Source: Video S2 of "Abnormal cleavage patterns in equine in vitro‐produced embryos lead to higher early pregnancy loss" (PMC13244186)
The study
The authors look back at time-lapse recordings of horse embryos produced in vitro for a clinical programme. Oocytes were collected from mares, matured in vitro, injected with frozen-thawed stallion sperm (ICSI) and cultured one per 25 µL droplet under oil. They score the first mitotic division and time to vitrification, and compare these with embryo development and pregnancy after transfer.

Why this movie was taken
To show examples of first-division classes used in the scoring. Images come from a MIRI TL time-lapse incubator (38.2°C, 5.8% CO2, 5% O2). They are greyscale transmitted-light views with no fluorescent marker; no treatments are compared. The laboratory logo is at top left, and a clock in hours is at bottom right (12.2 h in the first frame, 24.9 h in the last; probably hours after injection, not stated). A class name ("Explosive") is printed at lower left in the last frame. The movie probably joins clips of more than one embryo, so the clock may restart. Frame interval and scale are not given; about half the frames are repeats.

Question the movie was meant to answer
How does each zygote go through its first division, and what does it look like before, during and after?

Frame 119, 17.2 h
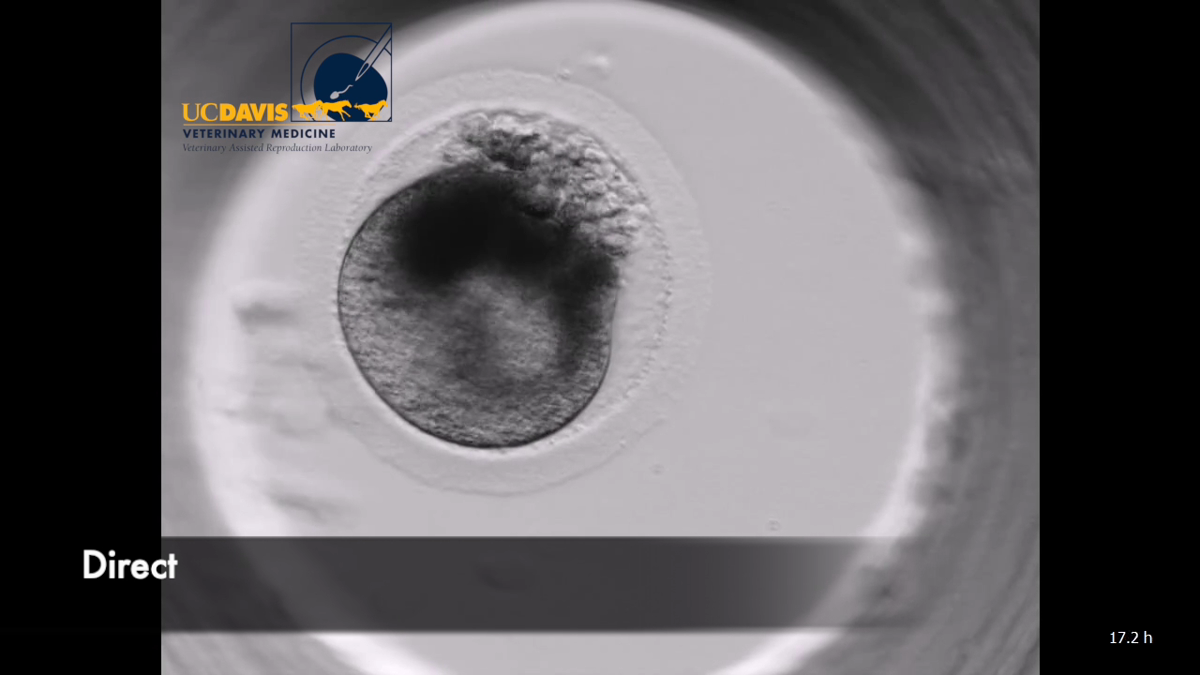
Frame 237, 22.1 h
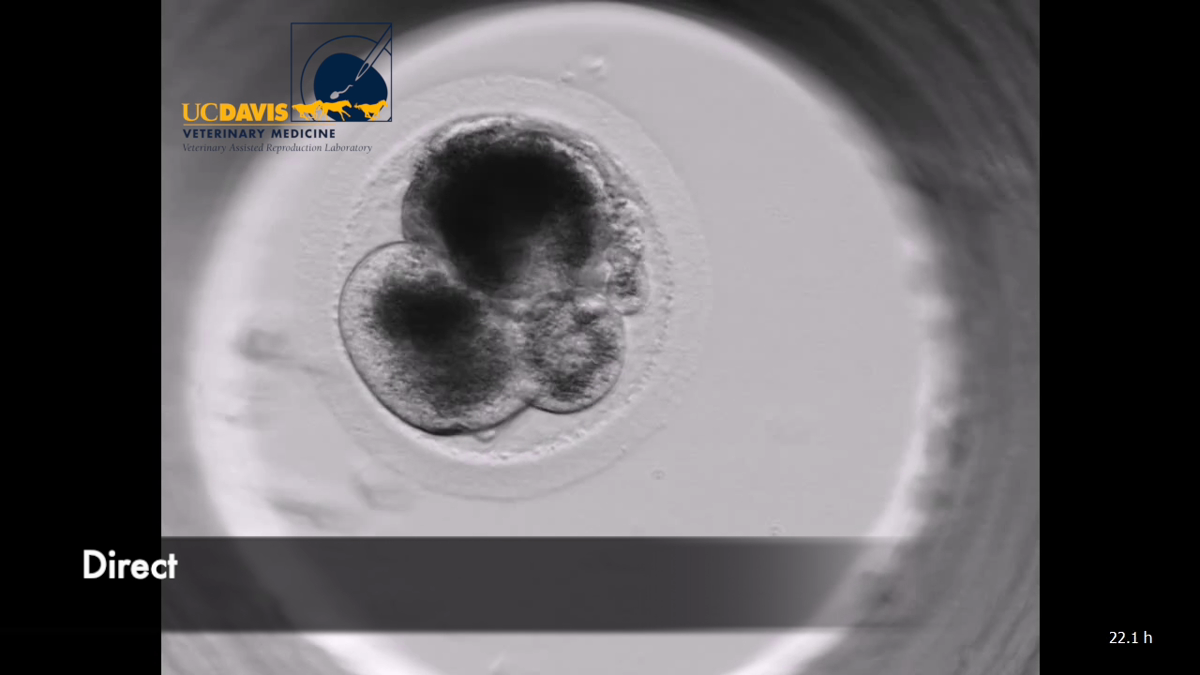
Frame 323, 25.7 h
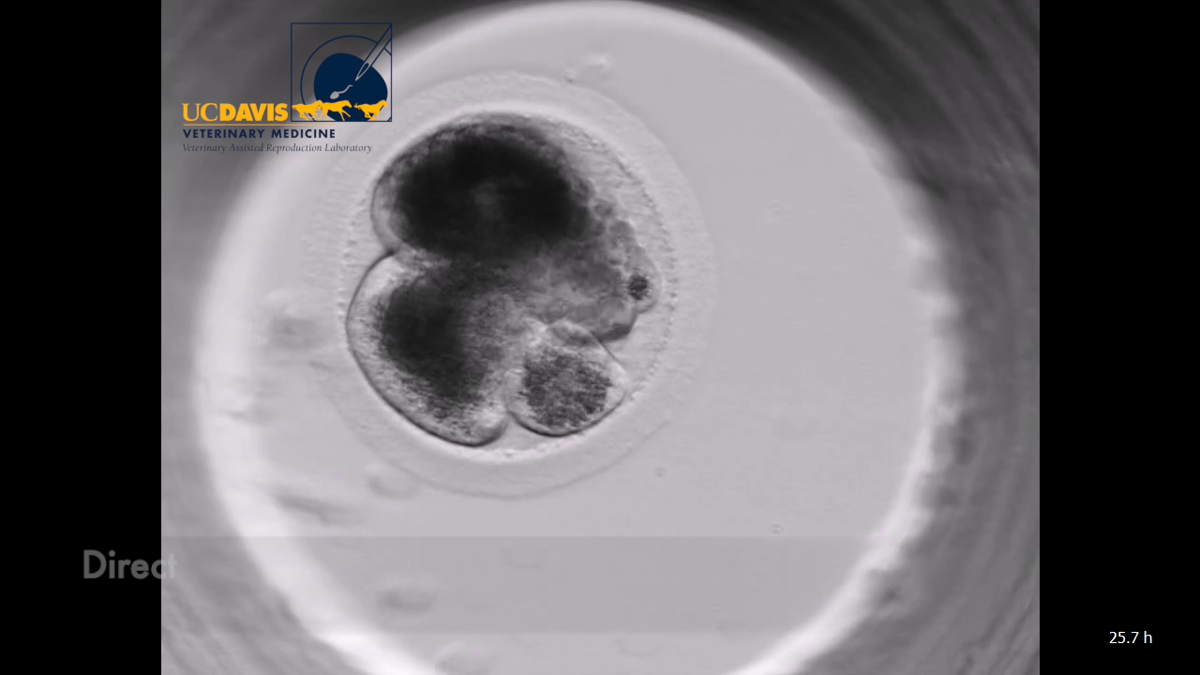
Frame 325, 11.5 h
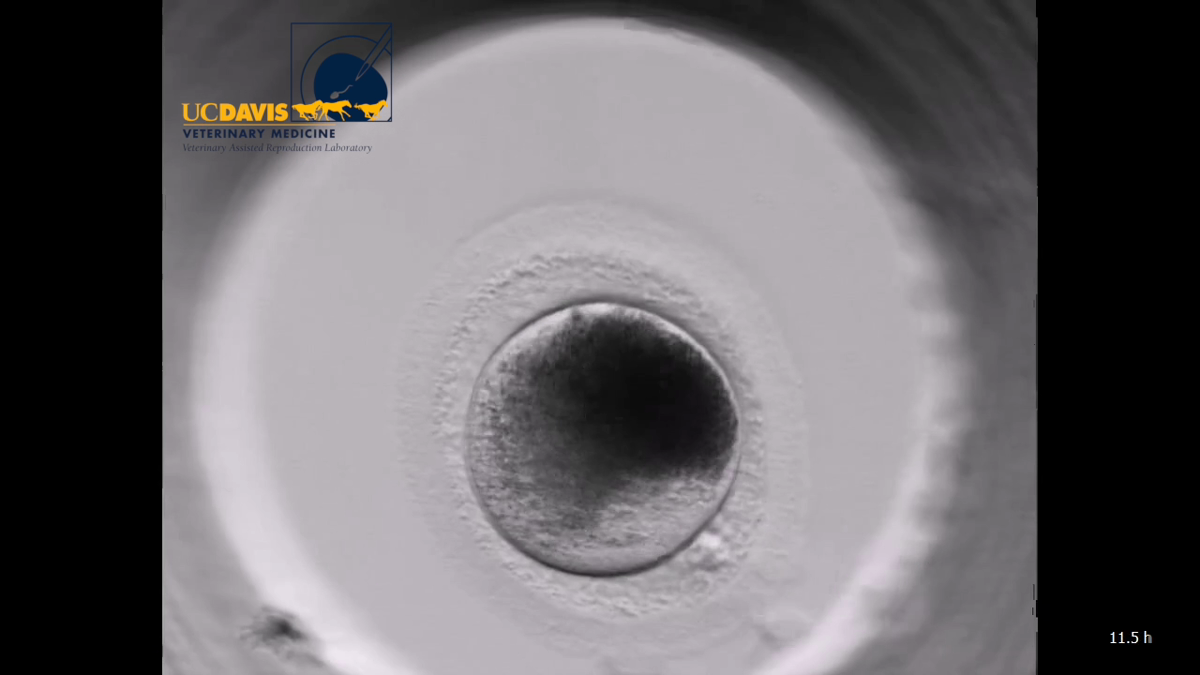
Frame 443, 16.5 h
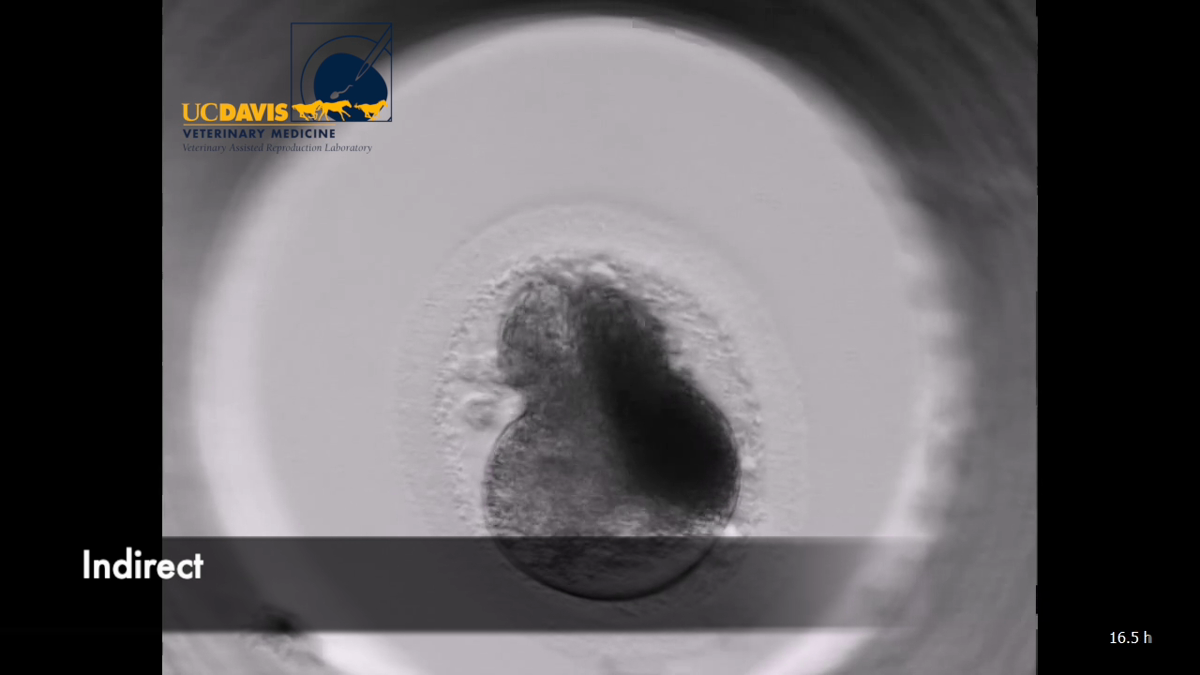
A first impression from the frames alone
All three zygotes share a sequence: one-sided cortical activity from about 13-14 h, a smoother rounded stage at about 18-20 h, then the cut. Seen: cortical flattening or blebbing starts at about 13.0-13.6 h (first), 14.0 h (second) and 13.2 h (third). Each main cell then regains a smoother, rounder outline (20.1, 19.2 and 18.3 h) shortly before it cuts (from 20.2, 19.6 and 18.7 h). Inference: shedding and the reversed constriction may be versions of one pre-mitotic contractile phase that ends with mitotic rounding. On that view, 'Indirect' differs by a strong interphase contraction rather than a failed division. The individual steps are in the notes, but not this shared programme or its close timing.

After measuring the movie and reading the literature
Horse zygotes shed, smooth over, then cleave
In four of four filmed horse zygotes, including one that divides normally, one side of the cell is first active for hours, the visible cell edge is smooth before division, and the cell then cleaves about 6 to 7 hours after the first visible activity; in the single 'Indirect' example a constriction that later disappears falls in the early active period and lacks the whole-surface burst of motion seen at every real cut.

What cannot be tested comes first. Neither movie labels DNA, so whether the smooth stage is mitotic, and whether chromosomes separated during the Indirect zygote's first constriction, stays open. A proxy from the pale cell centre failed.

Horse zygotes are known to push cytoplasm under the zona before they divide. The first reader proposed that three abnormal zygotes share a sequence: one-sided surface activity, a smooth round stage, then the cut. The order holds in three of three, and in the normal zygote of Video S1, so four of four. In Direct the cortex flattens at about 13.1 h, the remaining cell is almost circular at 19-20 h, and it deforms at 20.2 h. In Indirect a deep two-lobed cell merges into one smooth outline by 19.0-19.5 h and within minutes cuts into about four parts. In Explosive only the right side can be judged.

Several measurements qualify this. The normal zygote runs about 3 h earlier, so clock times are not shared; the interval from first visible activity to cut, about 5.6 to 7 h, is similar, but two onsets precede the recording. The normal cell is smooth about 4 h before its cut. Automated roundness did not rise. Projected area falls 6-15% at the cut in three of four, with threshold-dependent exceptions, and not convincingly in Explosive.

The ordinary explanation fits best: extrusion, then rounding, then cytokinesis. The source draws extrusion in every class. In mouse, smoothing around nuclear envelope breakdown and area loss just before cytokinesis are published. This is a horse example of a known kind.

What is left is the single Indirect zygote. The paper reads this class as two daughters that fuse. Here the constriction begins soon after surface activity starts, on the same side, and develops over hours. All four true cuts are bursts of under 0.8 h that also move the opposite pole beyond its earlier range, by 1.6 to 2.4 times. During the constriction the banner-free lower half stays at its resting motion and rises only at the cut. Against this, a narrower far sector partly under the banner does move more during the constriction, and a four-part cut would also follow a failed first division. I put a reversible contraction before division at about 60% for this one cell, and the wider claim about the class lower.

Measuring both intervals in all Indirect recordings, and labelled chromatin in research zygotes, would decide it.

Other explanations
1. Indirect is a true failed first cytokinesis, as the paper classifies it: about 35%. For: deep bilobed shape, later four-part cut, some far-sector motion. Against: early slow onset at the shedding side, no burst, only about 4 h to the next cut. Not excluded.
2. The smooth edge is an optical or rolling effect, not rounding: about 20% for Direct and 35% for Explosive (left side hidden); under 5% for Indirect, where two lobes visibly merge. One focal plane only.
3. Close timing is chance or selection: likely for the absolute times (hand-picked, trimmed clips; Normal is 3 h earlier), less likely for the order. With four zygotes and two unrecorded onsets the interval has no useful error estimate.
4. Shedding and constriction are one causal programme: cannot be tested; timing and side only.
5. Splice, encoding or banner artefact: excluded for the shape changes; the banner limits the Indirect area measurement.

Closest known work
- PMC8713988 (opened), nearest: mouse zygotes go through rounder-distorted-rounder sequences from interphase, smooth over around pronuclear envelope breakdown, and lose cross-section area as they round up just before cytokinesis; area changes are inhibited by an actin drug and a calcium chelator; some such movements also in abnormal human zygotes. Left as new here: the horse, the heavy one-sided shedding before it, and a deep constriction that reverses in one 'Indirect' zygote.
- PMC13244186 (source, opened): extrusion in all classes and the Indirect class; no rounding or interval.
- PMC6814755 (opened): macaque zygotes show cortical contraction-expansion cycles before first mitosis; no reversed furrow in the passages read.
- PMC8982894 (opened): mouse cortical contractions pause in mitosis and are found in fewer than half of zygotes.
- PMC9528162, PMC10036495, PMC11180787 (abstracts only): multipolar or abnormal first division in cattle and humans.
- Equine extrusion-timing papers cited by the source were not found in the open collection; known only through the source.

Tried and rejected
- Mask solidity as a smoothness measure: contaminated by debris and banner.
- One full-resolution run gave no output; repeated at lower sampling.
- Central pale zone as a proxy for nuclear envelope breakdown: no clean step in Direct, only a gradual trend in Normal.
- Area dip as a universal marker: fails in Explosive, threshold-dependent elsewhere.
- Shared clock time: fails in Normal.
- My earlier statement that nothing happens at the far pole during the Indirect constriction: too strong. One sector shows a rise, the banner-free half does not.
- My earlier statement that dark-mass partition and ruffling accompany every true cut: not clear in Explosive; withdrawn.

